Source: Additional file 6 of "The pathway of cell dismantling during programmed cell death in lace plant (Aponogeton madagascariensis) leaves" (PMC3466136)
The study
Lace plant leaves form holes between their veins by developmental programmed cell death (PCD). Within each vein-bounded area (areole), death begins in the centre and spreads outwards, stopping a few cells from the veins. The authors use live imaging and stains to follow changes in the cells of young "window stage" leaves.

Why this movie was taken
It is one of the short-term, high-magnification recordings made to look closely at particular events late in PCD. The leaf comes from a sterile-cultured plant with no genetic modification or death-inducing treatment described, and is mounted in distilled water under a sealed coverslip. It is a single transmitted-light view (DIC optics, according to the methods) with no fluorescent marker mentioned. The caption says both mesophyll and epidermal cells are in view, so cells at different depths may overlap. Playback is about 200 times real speed; no clock or scale bar is visible in the first and last frames, and the exact duration is not given.

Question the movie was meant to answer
What happens to the plasma membrane and cell contents late in PCD, and how does the timing compare between neighbouring cells and between cell layers?

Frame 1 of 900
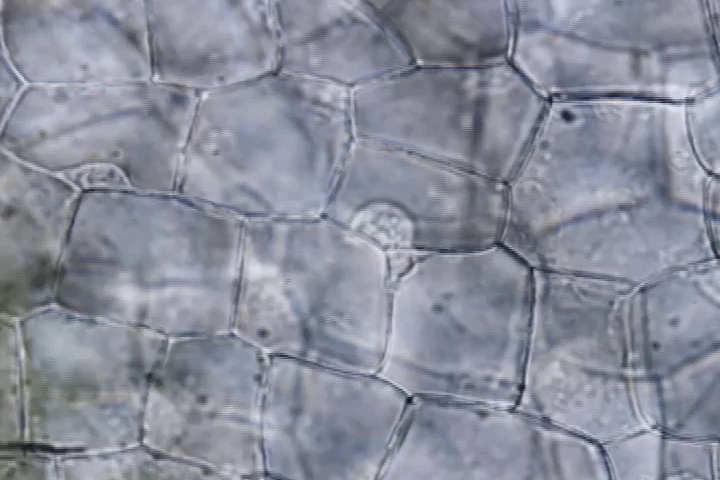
This young lace plant leaf is removing its own tissue to make a hole, and the dying front is already inside this field: most epidermal cells are still pressurised, but at least two have probably failed. A sharply outlined sheet of polygonal cells, probably epidermis, overlies blurred walls that should belong to mesophyll. In a living cell of this kind a large vacuole presses a thin layer of cytoplasm and the plasma membrane against the wall. In plant PCD, tonoplast rupture releases vacuolar hydrolases into the cytoplasm (PMC6817616), and the plasma membrane can then lose support and shrink from the wall.

Toward one side, the large cell beyond the central cell's end wall and the small cell below it are dented by neighbours whose walls bow into them, so both have probably lost turgor. The small cell also holds folded lines inside its upper wall, which look like a retracted membrane. Elsewhere the protoplasts appear to fill their walls. One central cell holds a granular dome against its lower wall, probably the nucleus in its cytoplasmic pocket; a flatter body in a cell to the left is probably another. The pale cells, with only a faint green cast toward one edge, fit the near-pigmentless late stage described in this species (PMC6817616). The movie will test whether neighbours and layers give way together.

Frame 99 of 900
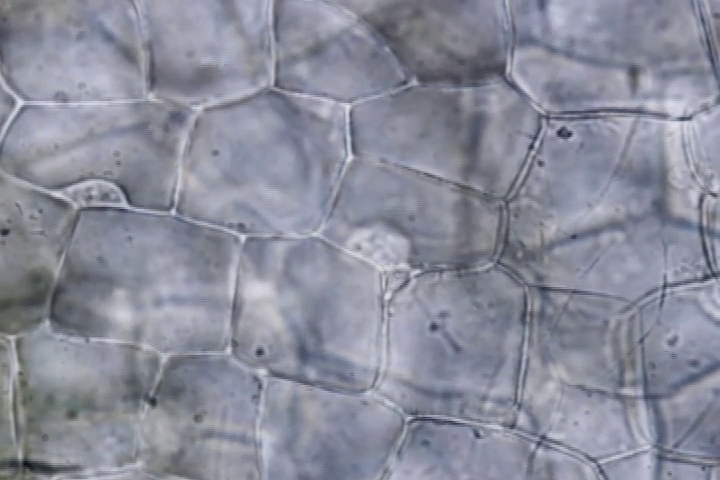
The pressurised epidermal cells hold steady and their vacuoles still look intact: no further wall relaxes and no further plasma membrane pulls inward. In the central cell, the rounded cell beside it, the small curved cell and several others, a small body wanders through the middle of the cell rather than along the wall. It is probably a vacuolar aggregate; such aggregates are known in late-stage lace plant cells (PMC6817616). Free movement there fits an open, unbroken vacuole. The large cell and the small cell, which looked already failed, show no such movement. Neither does the cell below the central one, whose dark particles stay fixed even though its walls are still taut.

The leaf drifts and the focus changes gradually, so newly sharp specks cannot be read as released organelles. Fine lines that cross cell boundaries over the failed cells are more likely surface features than cytoplasmic strands. The granular body in the central cell, probably its nucleus, loses its crisp outline while the flat one to the left keeps its edge; defocus is the likeliest reason.

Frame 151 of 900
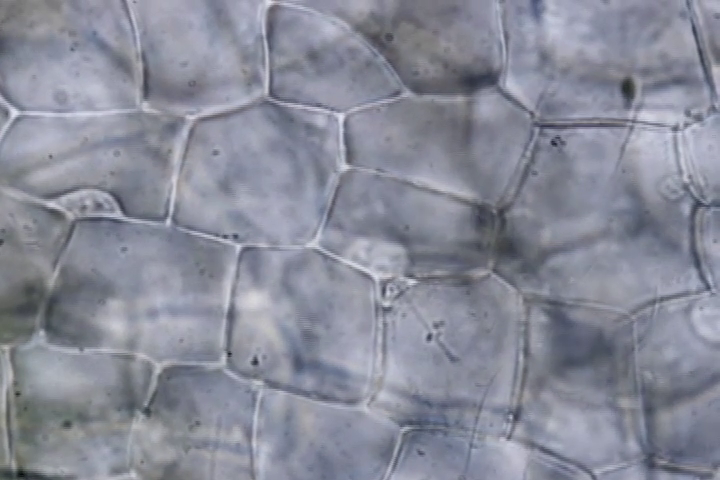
The deeper layer takes the first large step in view. Between about frames 111 and 131 the blurred outlines beneath the already failed epidermal cells and the cells next to them shift together: shadows beneath the small cell darken into one patch, and another darkens behind the central cell's end wall. Deep outlines over the other half of the field do not move. That local pattern, arising within about 20 frames, fits one or more mesophyll cells losing turgor and letting their walls move to new positions. Focus also softens on that side, perhaps because the sheet above sinks or tilts, but a refocus of the whole field would have changed walls everywhere.

The pressurised epidermal protoplasts above still fill their walls. The edge cell beside the small one still bows into it, and the central cell's wandering vacuolar body keeps moving, so neither has failed with the tissue below. The flat body to the left keeps its sharp rim. The central cell's nucleus-like body is blurred but has neither shrunk nor left its wall, which favours defocus.

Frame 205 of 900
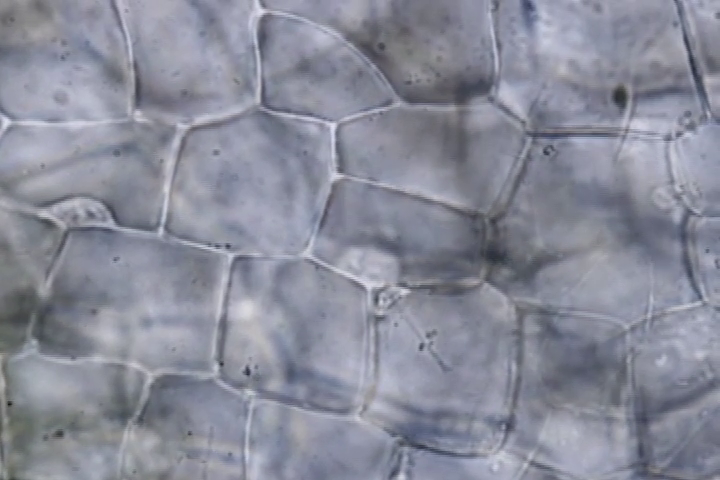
Two more epidermal cells lose turgor, some 50 frames after the disturbance in the tissue beneath that side. In the edge cell beside the small one, a pale rounded body narrows to a compact oval and vanishes at about frames 171–175. Within the same few frames bright particles scatter through the cell, and the wall it had pushed into the large cell springs back. The simultaneous wall relaxation makes a real failure of the cell likelier than a body drifting out of focus. Tonoplast rupture would explain it, by releasing contents into the former vacuole as the cell loses its ability to hold pressure, although no membrane is seen breaking.

At about frames 167–181 the cell under the one below the central cell fails too: their shared wall, almost straight before, bulges downward into it. The cell below the central one is therefore still pressurised and pushing. Neighbours are out of step, since the flat nucleus-like body and the central cell's body stay at their walls and no plasma membrane retraction is clear. Deep shadows beneath the large cell move again at frames 195–201, while the dark patch beneath the small cell spreads and softens; both fit continuing rearrangement of mesophyll.

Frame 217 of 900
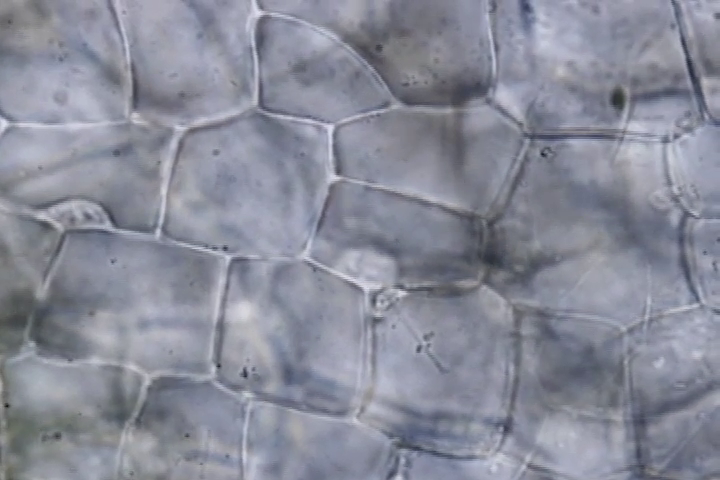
The epidermal layer holds steady over this short interval: no plasma membrane draws away from its wall, and no further cell loses turgor. The flat nucleus-like body and the central cell's pale body keep their size and their places against the walls, while the rounded, vesicle-like bodies by a side wall of the large cell beyond the central cell's end wall also persist. The small shift shared by walls and contents is movement of the whole leaf.

The edge cell still contains scattered bright particles and its relaxed wall does not bulge again, as expected if its loss of pressure is permanent. Its plasma membrane cannot be traced, so it may still lie at the wall after the vacuole has failed. The cell below the central one keeps bulging into the failed cell beneath it. The deeper dark patch keeps roughly its form, so the mesophyll makes no visible new move.

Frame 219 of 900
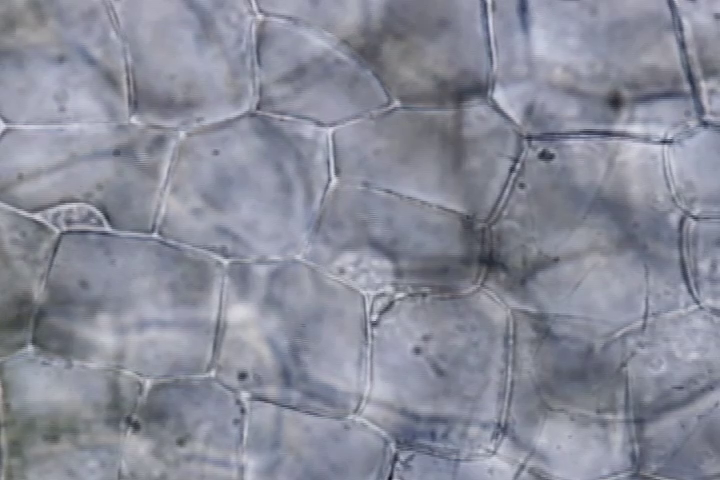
The epidermal cells show no definite step of dismantling here. Sharpness changes abruptly across the whole field, with surface-like specks blurring as walls resolve into paired edges, so the focus has probably moved deeper into the same cells.

The new plane shows that the central cell's probable nucleus is still a rounded, granular body against its wall, so its earlier loss of outline was defocus. The flat body to the left also remains bounded. In the cell below the central one, the small corner body now appears as an irregular strand bridging two walls. It may be cytoplasm lining the corner, and local membrane retraction cannot be excluded, but the rest of that protoplast shows no clear gap from its wall, and the cell still bulges into the failed cell beneath it.

The deeper plane also tests the edge cell. The bowed wall that it once pressed into the small cell was plain at a similar depth before, and it does not come back into view. The edge cell has therefore really lost turgor, and its granular interior belongs to a failed cell.

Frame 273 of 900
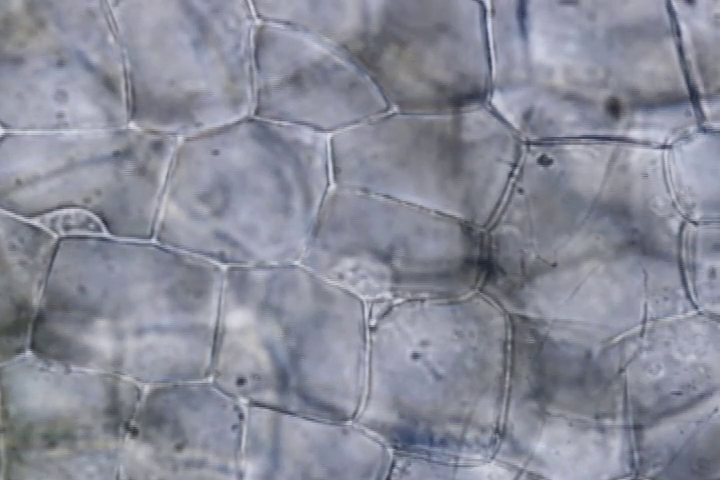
The epidermis is in a holding phase while the tissue beneath it moves twice. At frames 225–229 deep shadows beneath the cell below the central one and the small cell shift within about four frames, and at 271–273 another deep outline begins to move near the pressurised cell at the far edge. The epidermal walls above keep their positions and sharpness, so these are probably mesophyll cells giving way rather than a change of focus.

No epidermal protoplast collapses. Both probable nuclei, the flat one to the left and the central cell's granular body, keep their wall positions, and the wandering bodies in the central and rounded cells keep moving, which suggests intact vacuoles there. In the cell below the central one, by contrast, the dark particles hold the same arrangement throughout.

That cell's corner strand sharpens into a thin line bridging two walls, but the gap behind it does not widen, so it is probably a boundary of cytoplasm in the corner. The edge cell stays granular with relaxed walls, as expected of a failed cell. The mesophyll is thus changing here while the epidermis above it waits.

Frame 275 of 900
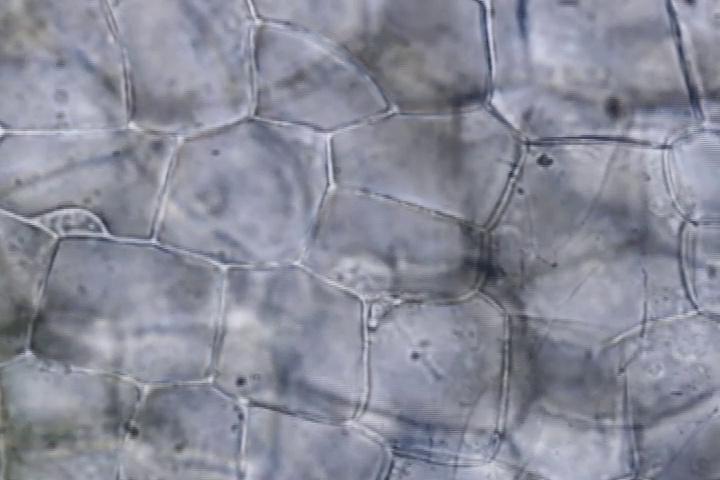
A deeper cell beneath the cell below the central one gives way, probably a mesophyll cell losing turgor. Within two frames a closed, cell-shaped set of deep outlines, larger than the epidermal cell above it and not following its walls, shifts to a new position. The outline near the far edge of the field moves on in the same two frames. Epidermal walls elsewhere keep their positions and sharpness, so a change of focus cannot explain it.

The epidermal cell directly above is affected but has not collapsed. Its side wall farther from the corner strand moves very slightly inward, perhaps because the tissue supporting it has changed shape or because its own pressure is starting to fall. A curved line becomes clearer inside the same wall's lower end, but a faint trace was already there and no clear gap has opened.

The response is local: the flat and central probable nuclei remain bounded, and the corner strand and dark particles hold their places.

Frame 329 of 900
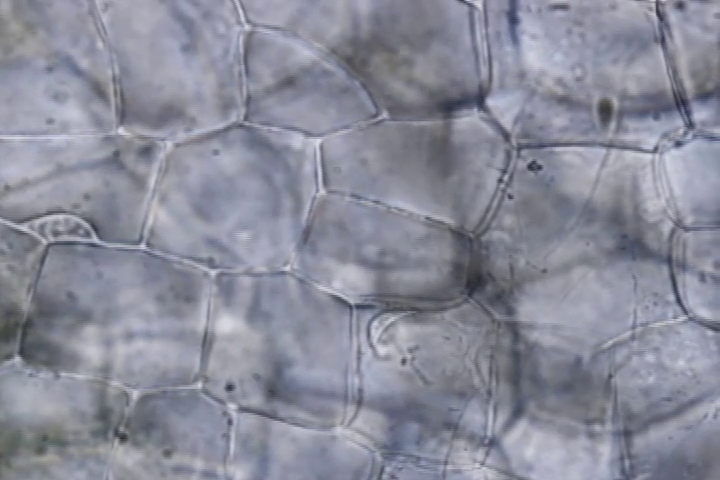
The cell below the central one is now collapsing, about 25–30 frames after the deeper cell beneath it gave way, which puts probable mesophyll ahead of epidermis here. The deep outlines finish most of their shift by about frame 283. Then turgor fails: by about 305 the bulges this cell had made relax and the central cell bows into it instead. The upper corner holds until about frame 302, then lets go abruptly by 311, drawing its pocket of cytoplasm inward as a rounded crescent. Retraction continues more slowly, and by frame 329 wavy membrane folds stand inside the opposite side wall. The wall keeps its general shape, so the protoplast is shrinking within it. Tonoplast failure is the probable cause, but no rupture is visible here.

I earlier took the corner strand's stability as evidence against retraction there; it was probably the inner edge of cytoplasm held in that corner until its attachment failed. The crescent may contain the nucleus, though this is uncertain.

At about frame 302 the cell across the large cell's upper wall also fails: the wall it had pushed into the large cell eases back and granules appear in it. Other neighbours are out of step: the flat probable nucleus stays bounded, and the central cell shows no retraction although its granular body blurs, perhaps through defocus.

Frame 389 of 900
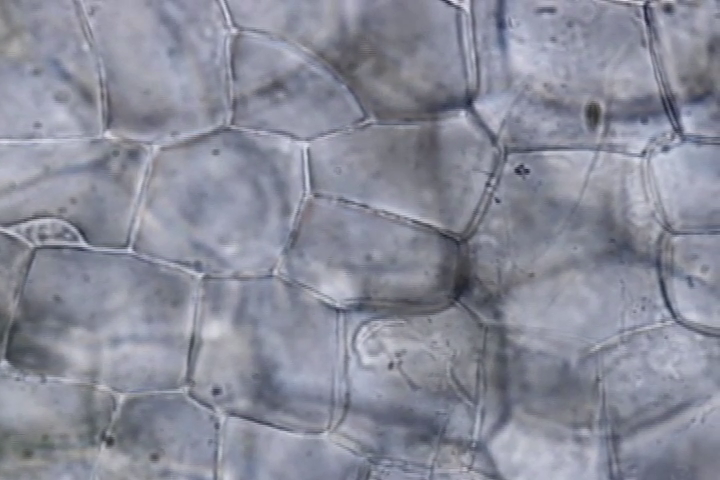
The collapsing cell below the central one keeps shrinking, now slowly and on more than one front. Its plasma membrane separates further from the wall shared with the central cell, and the crescent from the failed corner broadens into a rounded, folded lobe. Along the opposite side, the wavy membrane moves inward and the gap behind it widens, while the wall keeps its shape. After the abrupt corner release, this gradual phase probably reflects continuing water loss from a protoplast without turgor, with remaining attachments yielding one by one. The dark particles stay fixed relative to the wall while the membrane moves past them, so they probably sit on the outer face of the cell and say little about whether the membrane has burst. The lower part of the cell is still unclear.

No close neighbour follows. The flat probable nucleus remains sharply bounded, the central cell's pale body stays against its wall while its wandering vacuolar body keeps moving, and the large cell beyond keeps its vesicle-like bodies. Collapse is therefore timed cell by cell within the epidermis. The deeper shadows change little, so no further mesophyll cell gives way under this group.

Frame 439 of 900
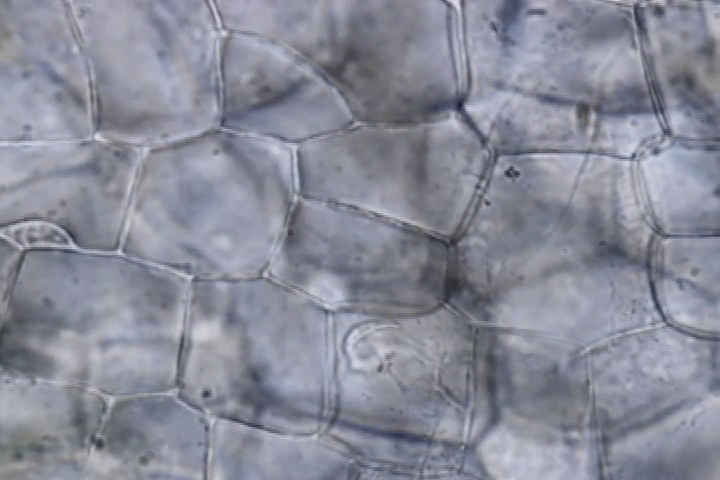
The next step comes from below again: a deeper cell, probably mesophyll, gives way beneath the central cell and the cells around it. Between about frames 425 and 437 the rings behind the rounded cell, between the central cell and the flat probable nucleus, give way to an oblique shadow. The small curved cell's patch becomes a diagonal band, and a shadow forms along the central cell's side wall. Together these shifts trace large cell-shaped outlines that cross beneath the epidermal walls, which keep their places and most of their sharpness. That is hard to explain by focus. Deep outlines near the top of the field, around the dark oval body, shift at the same time, so more than one deep cell may be involved.

The central cell shows an earlier warning. The body that had wandered through its vacuole comes to rest at about frames 403–411, before the deep shift, although its walls still bulge. In companion recordings of this leaf, such aggregates stop moving after tonoplast rupture, so its tonoplast has probably failed.

The cell that collapsed first has reached a near-pause: its lobe, membrane folds and dark particles keep almost the same positions, perhaps because remaining attachments hold it. No second epidermal membrane retracts in this group.

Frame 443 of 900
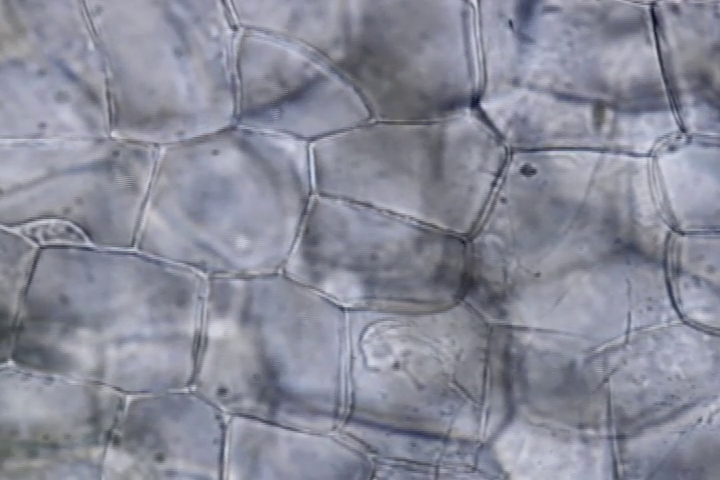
The dying tissue takes no visible new step over this brief interval. The collapsing cell below the central one stays in its near-pause: its retracted lobe, membrane folds and dark particles keep their spacing from the wall. The whole leaf slides sideways in one quick step, carrying walls and contents together, so this is movement of the mount or tissue, not of protoplasts. It also shows that the shrunken protoplast is held in place within its wall, probably by remaining attachments, since it does not lag or swing when the cell is moved.

Both probable nuclei stay at their walls, and no second plasma membrane retracts in this group. The focus sharpens slightly with the slide, yet the deep outlines beneath the central and rounded cells keep the new arrangement they took up just before. They do not return to their earlier form, which supports a lasting change in the mesophyll rather than a focus step. The central cell still bulges into its collapsed neighbour, so it has kept its pressure so far.

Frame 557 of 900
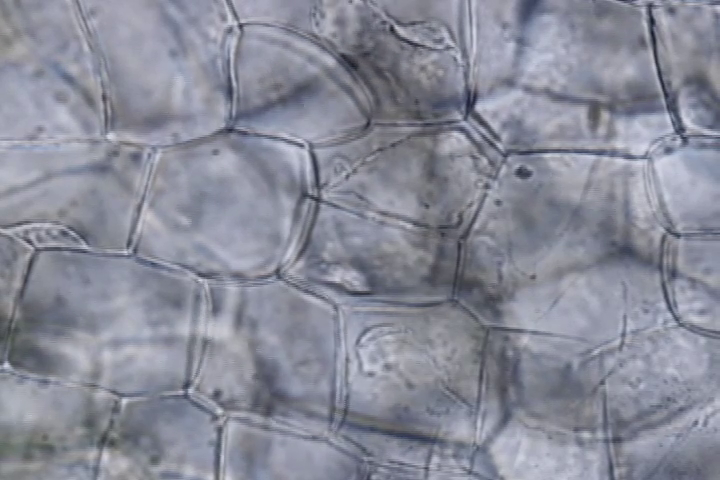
Turgor fails in one epidermal cell after another, and the walls act as pressure gauges. The central cell goes first, at frames 449–455, some 20 frames after the deeper cell beneath it gave way and about 40 after its wandering body came to rest. Its lower wall stops bulging into the already collapsed cell, while its still-turgid neighbours bow into it from the side and above. The cell above follows: its wandering body stills by about 471, and the wall it had pushed into the central cell straightens at 515–517. By about 529 its plasma membrane has begun to peel from an upper corner and the far side, leaving a vesicle-like body outside. The next cell along loses pressure at about 533–537, again after its body has stopped, and by 557 a folded membrane and a probable nucleus stand free of its walls.

The order is therefore stilled vacuolar body, pressure loss, then visible retraction, which fits tonoplast failure before the plasma membrane gives way; distilled water should not cause plasmolysis. The central cell's nucleus-like body becomes irregular, though its membrane is hard to trace. The small curved cell and the rounded cell beside the central cell stay turgid with moving bodies, so timing differs even above the same disturbed mesophyll. Spread by a signal remains a guess.

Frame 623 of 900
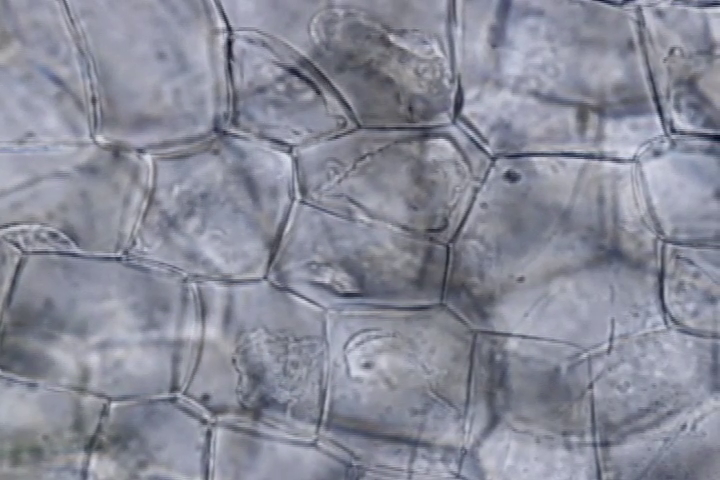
Collapse takes at least five more epidermal cells, some abruptly. At frames 557–561 the cell to the left of the first to collapse loses turgor, and by 568 it holds a crumpled, granular protoplast pressed against their shared wall. Its other side neighbour bows into it. At about frame 571 a cell near the far edge relaxes the wall it had pushed into the large cell; by about 590 a membrane stands inside its walls, and another cell above retracts too. They lie away from the first cluster, which argues against a simple cell-to-cell wave.

Beneath the rounded and small curved cells, deep outlines shift in two steps, at about 579 and 587–591, while the walls above stay sharp, so mesophyll cells are probably giving way there. The rounded cell's wandering body comes nearly to rest by about 591. The rounded cell then loses pressure at 601–603 and the curved cell at 607–611: their bulging walls flatten, granules appear, and by 623 the curved cell's membrane has left its wall. Mesophyll again goes first, by about 15–30 frames. Shared support from below could explain why these two fail almost together, though chance is possible.

Walls persist while protoplasts shrink. The cell with the flat probable nucleus now bows into the rounded cell, so it still holds pressure.

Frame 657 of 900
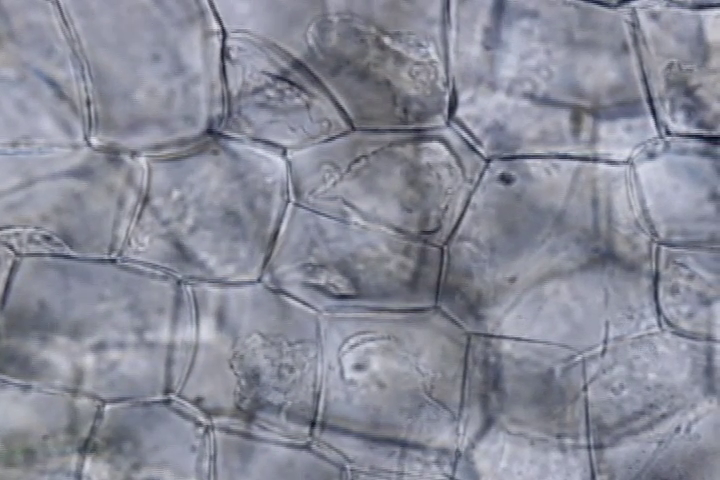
The epidermis is mostly between collapses, and protoplasts that have already failed settle inside walls that keep their shape. The small curved cell changes most. Its plasma membrane and granular contents fold further away from the curved wall, gradually rather than in one snap, as expected if a protoplast without turgor goes on losing water and attachments. The rounded cell that failed with it stays scattered with granules but still shows no clear retracted membrane, so similar timing of pressure loss does not mean similar timing of shrinkage.

The cell beneath the crumpled protoplast begins to weaken: from about frame 625 its lower-left neighbour bows slowly into it, so its pressure is falling gradually rather than all at once. The cell with the flat probable nucleus still bows into the rounded cell, and the cell beside the crumpled protoplast still bows into it, so both hold pressure next to dead or dying neighbours. Contact alone is not enough to trigger immediate collapse.

Deep outlines shift at about frames 637–647 beneath the rounded cell and toward the crumpled one while the walls above stay sharp. A mesophyll cell is probably giving way, this time beneath epidermis that has already failed, so the layers do not always follow the same order.

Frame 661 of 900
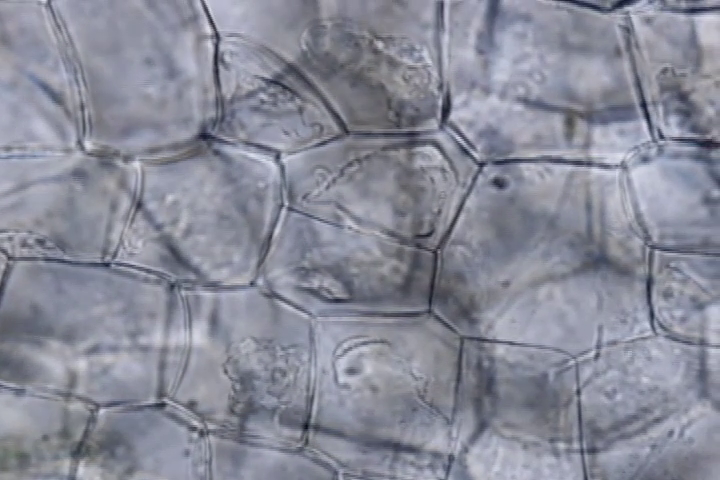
Something beneath the failed epidermis shifts abruptly. By frame 659 the oblique shadow under the rounded cell has become a distinct dark line, and another diagonal band crosses beneath the small curved cell's outer wall. Both persist while epidermal walls and membrane folds stay as sharp, and the whole leaf slides sideways in the same instant. The bands move relative to the walls above them, so the slide alone does not account for them. They are probably mesophyll walls. A deep cell losing turgor could let its walls spring to new positions and tug the sheet, though the reverse, a nudge that displaced already slack mesophyll, would look much the same.

In the same step the cell beneath the crumpled protoplast loses more pressure: the upper wall it shares with that protoplast shifts and its lower-left neighbour bows further into it.

The retracted protoplasts ride along with their walls without lagging, so they are probably still anchored or wedged in place. The cell with the flat probable nucleus still bows into the rounded cell, and the crumpled protoplast's other neighbour still bows into it. Both therefore keep their pressure, and this disturbance has not immediately triggered their collapse.

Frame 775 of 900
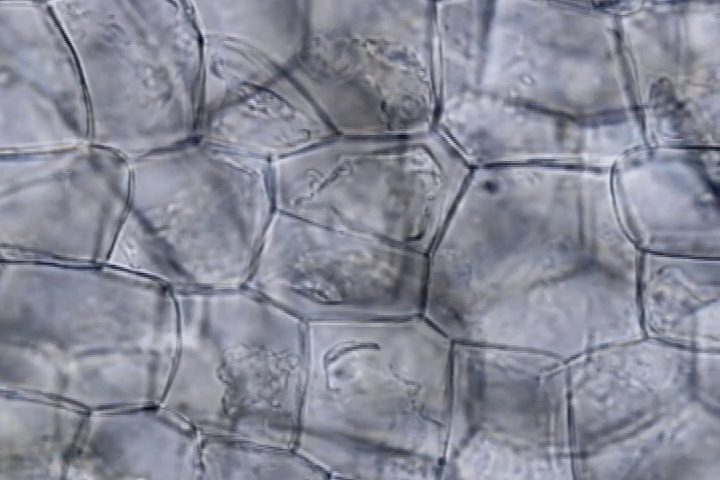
Another epidermal cell loses turgor: the large cell above the rounded cell, next to the small curved cell. Faint granules appear in it by frame 680, and by 699 the wall it had pushed into the rounded cell has straightened. The cell with the flat probable nucleus now bulges into it, as does its outer side neighbour. The granules regroup through frame 775 without a clear membrane gap, so pressure loss again comes before visible retraction. The cell beneath the crumpled protoplast also finishes giving way by about 675, when the neighbour bowing into it reaches its limit.

The flat probable nucleus stays at its wall but is pressed thinner: its dome has about the same height as at the start until the late 600s, then falls to roughly half by 775. Its cell still bows into two failed neighbours, so a vacuole swelling into the space they yield probably squeezes it against the wall. Companion recordings of this leaf describe such displacement before tonoplast rupture, so this cell may be nearing failure.

The cell above the curved one keeps shrinking: its rounded lobe crumples between about frames 680 and 718. The first collapsed protoplast barely changes, and the crumpled protoplast's neighbour stays turgid. A deep band shifts beneath the curved cell at about 761–773, probably another mesophyll wall moving, here after the epidermis above had failed.

